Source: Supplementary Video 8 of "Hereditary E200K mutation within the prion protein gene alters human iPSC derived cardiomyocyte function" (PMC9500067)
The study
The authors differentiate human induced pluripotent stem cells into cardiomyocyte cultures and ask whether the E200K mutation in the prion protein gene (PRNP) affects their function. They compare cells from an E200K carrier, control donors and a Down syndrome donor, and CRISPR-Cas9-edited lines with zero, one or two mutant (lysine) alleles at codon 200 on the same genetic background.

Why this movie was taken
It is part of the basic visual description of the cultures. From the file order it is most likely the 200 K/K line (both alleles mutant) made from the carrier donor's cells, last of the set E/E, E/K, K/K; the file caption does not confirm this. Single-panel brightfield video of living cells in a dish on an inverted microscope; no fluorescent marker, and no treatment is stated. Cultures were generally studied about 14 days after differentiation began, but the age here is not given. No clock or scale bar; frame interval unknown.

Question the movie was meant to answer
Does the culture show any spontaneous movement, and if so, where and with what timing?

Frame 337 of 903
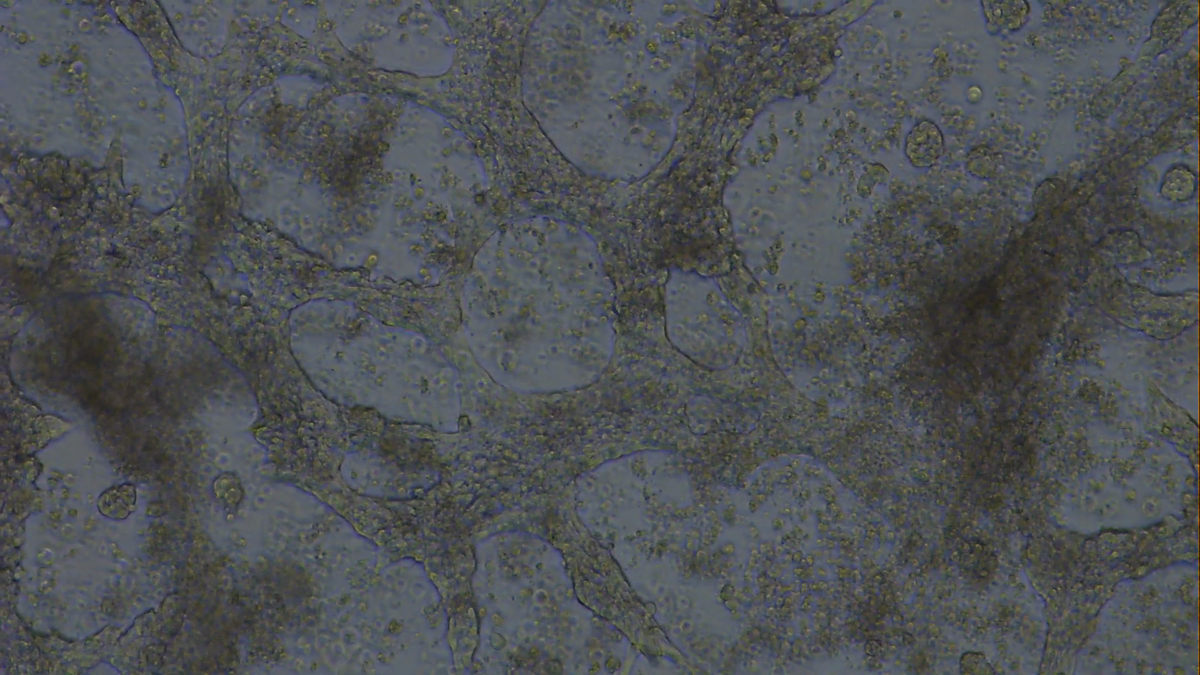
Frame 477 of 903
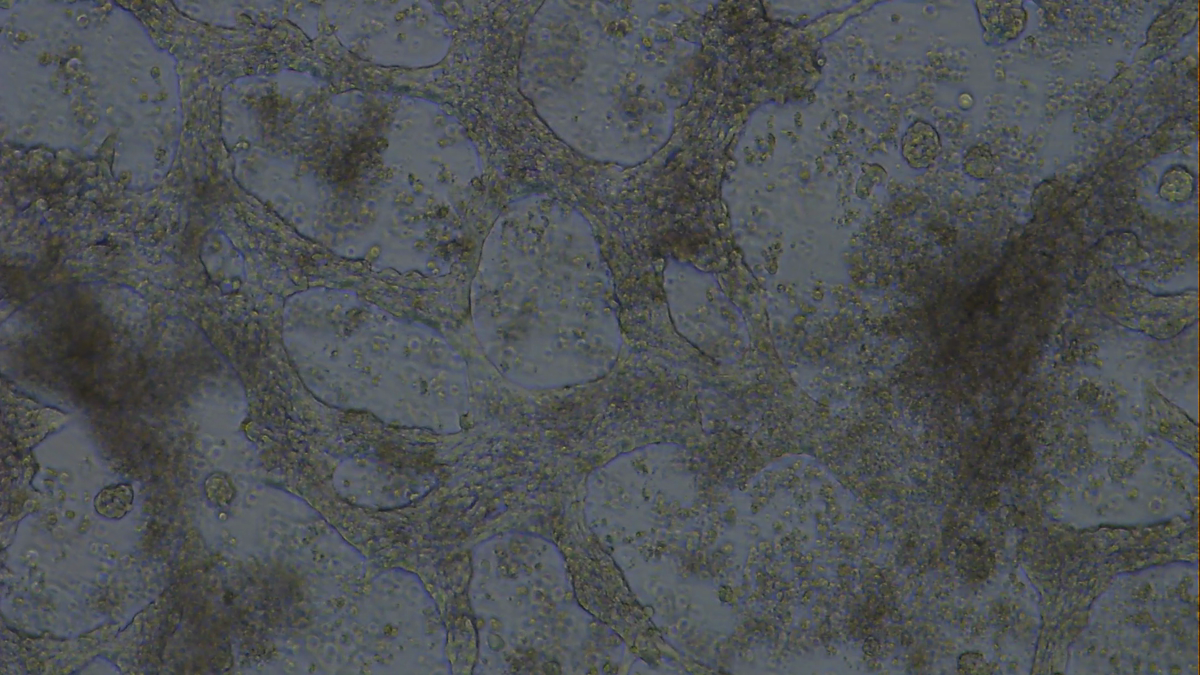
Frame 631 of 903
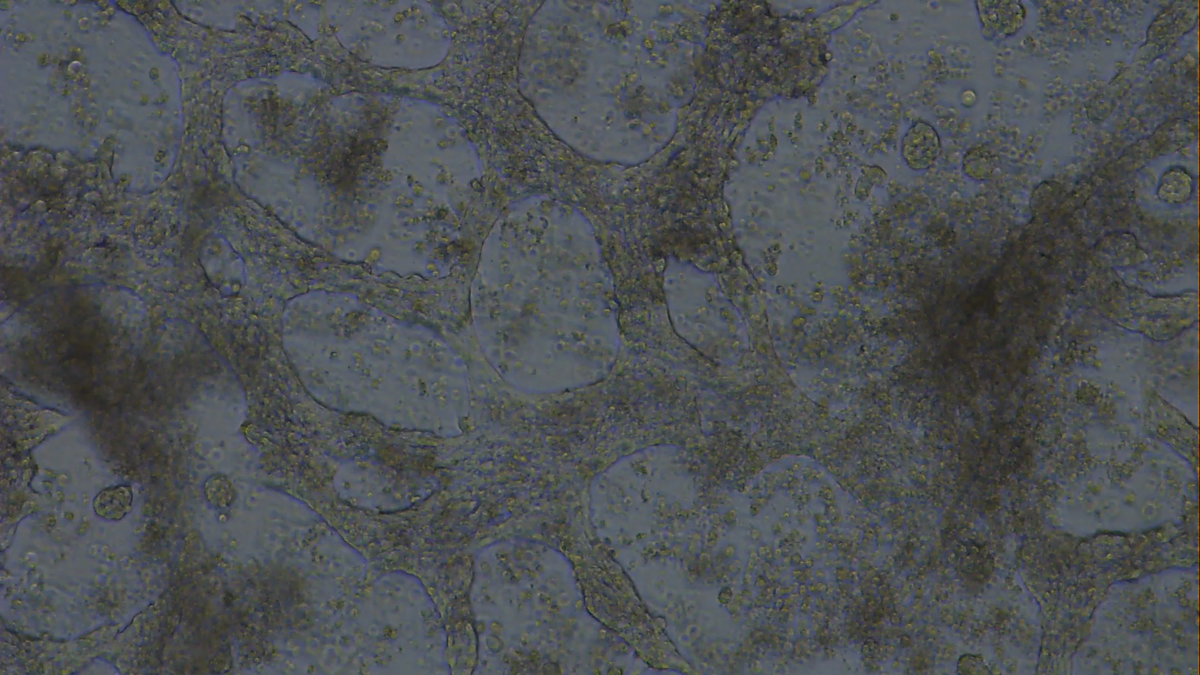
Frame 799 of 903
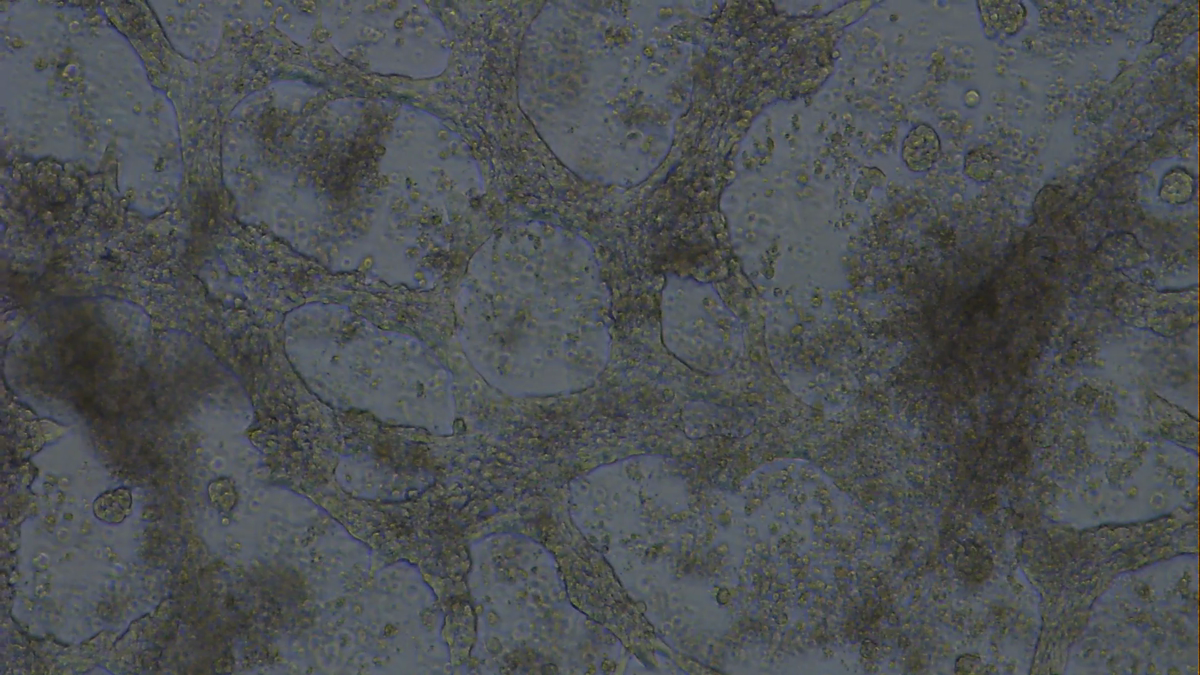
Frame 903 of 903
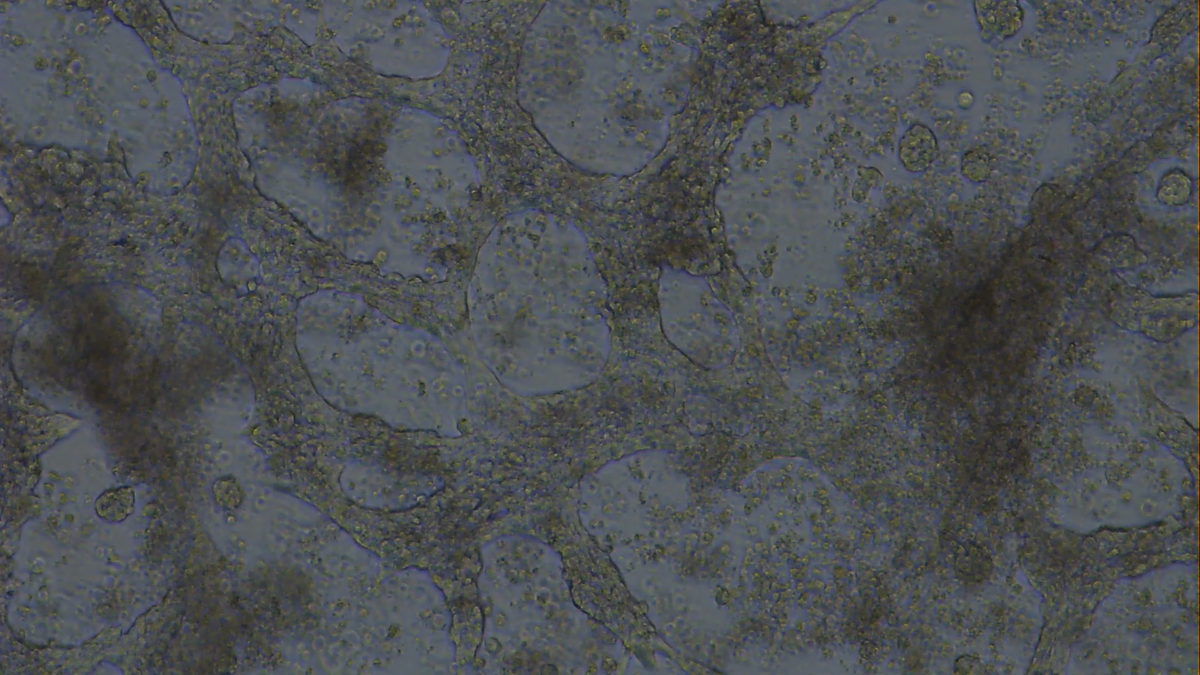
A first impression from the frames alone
After frame 442 the corner may be late only when its beat falls due during the left cords' outward swing. Seen: the corner contracts near 442, 495, 551, 589, 629, 672, 711, 768, 806 and 876. The left cords' inward limits repeat about every 31 frames from frame 8. If each corner beat is due 38 frames after the last, the due times can be placed in the left cycle (0 = inward limit). The three beats that came on time or one frame late (589, 711, 806) were due late in the inward stroke, at roughly 0.8-0.95. The six late ones (495, 551, 629, 672, 768, 876) were all due at roughly 0.05-0.4, mostly during the outward swing. Before 442, beats due in that same window (for example 138 and 291) were on time. Known: a weakly coupled pacemaker can be delayed or advanced according to when its neighbour fires (modulated parasystole), and stretch can also change firing. Inference: the left rhythm may begin to influence the corner through weak electrical or mechanical coupling, so the two would not be fully independent. This qualifies the notes. Nine intervals and a split chosen after looking could be chance, and two of the delays are only 2 and 5 frames.

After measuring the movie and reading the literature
Irregular heart-cell corner: left-side influence unproven
In one movie, a corner of a heart-cell culture beats like a clock and then turns irregular; its six late beats line up with the rhythm on the far left, but nine intervals cannot separate that from chance, and the corner is more plainly tied to a nearer patch of tissue that the first reading overlooked.

The test that would decide the question, pacing or removing the left cords, cannot be run on a finished movie. What follows concerns one corner in one movie.

Different parts of this network of human heart cells keep different time. The lower right corner beats every 37.9 +/- 0.7 frames for eleven intervals, then after frame 442 runs 53, 56, 38, 40, 43, 39, 57, 38 and 70. The left cords keep 30.65 +/- 0.63 frames throughout. The claimed pattern is there: 6 of 6 late beats were due at left phase 0.09-0.45, and 3 of 3 others at 0.83-0.93.

Whether it means anything is undecided. Because 38 frames is 1.24 left cycles, due phases are chained to earlier beats. Shuffling gives p=0.06-0.11 in three tests and about 0.01 in two sharper ones; pooling all 20 intervals gives an uncorrected 0.002. Allowing for the window having been chosen after looking, p is 0.075-0.11. Before 442, 0 of 3 beats due in the same window were late, so the left influence would have to switch on mid-movie. Power is only about 38%, so a real effect could be missed.

The first reading overlooked a nearer partner. Tissue on the right edge contracts with about every second corner beat: 12 events for 21 beats, 11 of them 5.6-14.1 frames after the corner. In the twelfth, after the longest pause, the edge leads by 3.5 frames, although first movements are simultaneous within sampling. The upper right moves every 92 frames, locked to every third left beat, 10 of 10, and corner delay relates to it about as well as to the left (rank p=0.012). The last beat thus has the order upper right, edge, corner. That is one event; what ended the pause is untested.

Of five other movies, none repeats the case: four show one essentially field-wide rhythm and one was not trackable. Two of those four pause with no rival rhythm in view, so intrinsic irregularity is sufficient, though not proven. The supplement list shows this movie is the corrected 200E/E line, not 200K/K, so no link to the mutation can be drawn. The paper reports well-level irregularity only. Phase-dependent delay in iPSC heart cells (PMC12900431) and intermittent 2:1 to 4:1 coupling (PMC12477673) are published.

Verdict: the timing is real, left control is undecided, and an irregular corner pacemaker with a link to its right-edge neighbour is the most likely account.

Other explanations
1. Left rhythm delays the corner through weak coupling (modulated parasystole): about 20%. For: 9 of 9 split, p 0.008-0.11, pooled Fisher 0.002 uncorrected. Against: 0 of 3 before 442, so coupling must change; similar due phases give delays of 2.4 (0.14), 18 (0.09) and 31.5 frames (0.17); window-corrected p=0.075-0.11.
2. Influence through the right edge and upper right: about 20%. Upper-right events fall 0.3-3.5 frames before every third left inward limit, 10 of 10, so that tissue is locked 3:1 to the left. Delay against its phase gives rank p=0.012, R2 p=0.07, as good as the left and not separable from it. Final order upper right 866.1, edge 872.5, corner 876.1. Against: only 1 of 12 edge events leads; pauses follow beats without an edge response in 3 of 5 and beats with one in 1 of 4, not a clear difference; locking of beats to the upper right p=0.12-0.16.
3. Stretch from the left swing: under 5%; the corner patches carry only about 3-9% of motion power at the left period.
4. Dropped beats (simple exit block): under 5%; pauses are 1.4-1.5 and 1.83 cycles, not 2.
5. Tracking or encoding artefact: under 2%; the beats are visible by eye.

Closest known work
Nearest: PMC12900431 (opened, passages): in human iPSC cardiomyocyte spheroids a light-evoked stimulus delays or advances the next beat according to phase, and this is used to model modulated parasystole. Same: the kind of effect proposed. Differs: imposed stimuli, voltage recording, full response curve.
PMC12477673 (opened, passages): engineered iPSC heart tissue in rabbit heart shows intermittent entrainment at 2:1 to 4:1. Same: intermittent coupling and integer ratios. Differs: graft and host, calcium imaging.
PMC8178324 (opened, passages): two stem-cell-derived clusters change interval when joined and recover when separated. Differs: steady synchronization.
PMC5797104 and PMC8313529: not opened, abstracts only; mechanical entrainment and communication.
Left as new: only a single-movie example of 3:1 and roughly 2:1 relations in one field, with one beat in reversed order.

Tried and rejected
Delay against upper-right phase (as good as left, but locked 3:1 to it); pauses after corner beats without an edge response (3 of 5 v 1 of 4); locking of actual beats to left or upper right (p 0.12-0.46); a 19-frame driver (0.00-0.02 of motion power); missed-beat multiples; a second rhythm in five other movies. ICA was used only to find regions. The single-patch jump at frames 840-857 was treated as a matching slip. First-movement times for beats 214.7 and 405.0 were contaminated by the preceding relaxation and replaced by half-rise times.

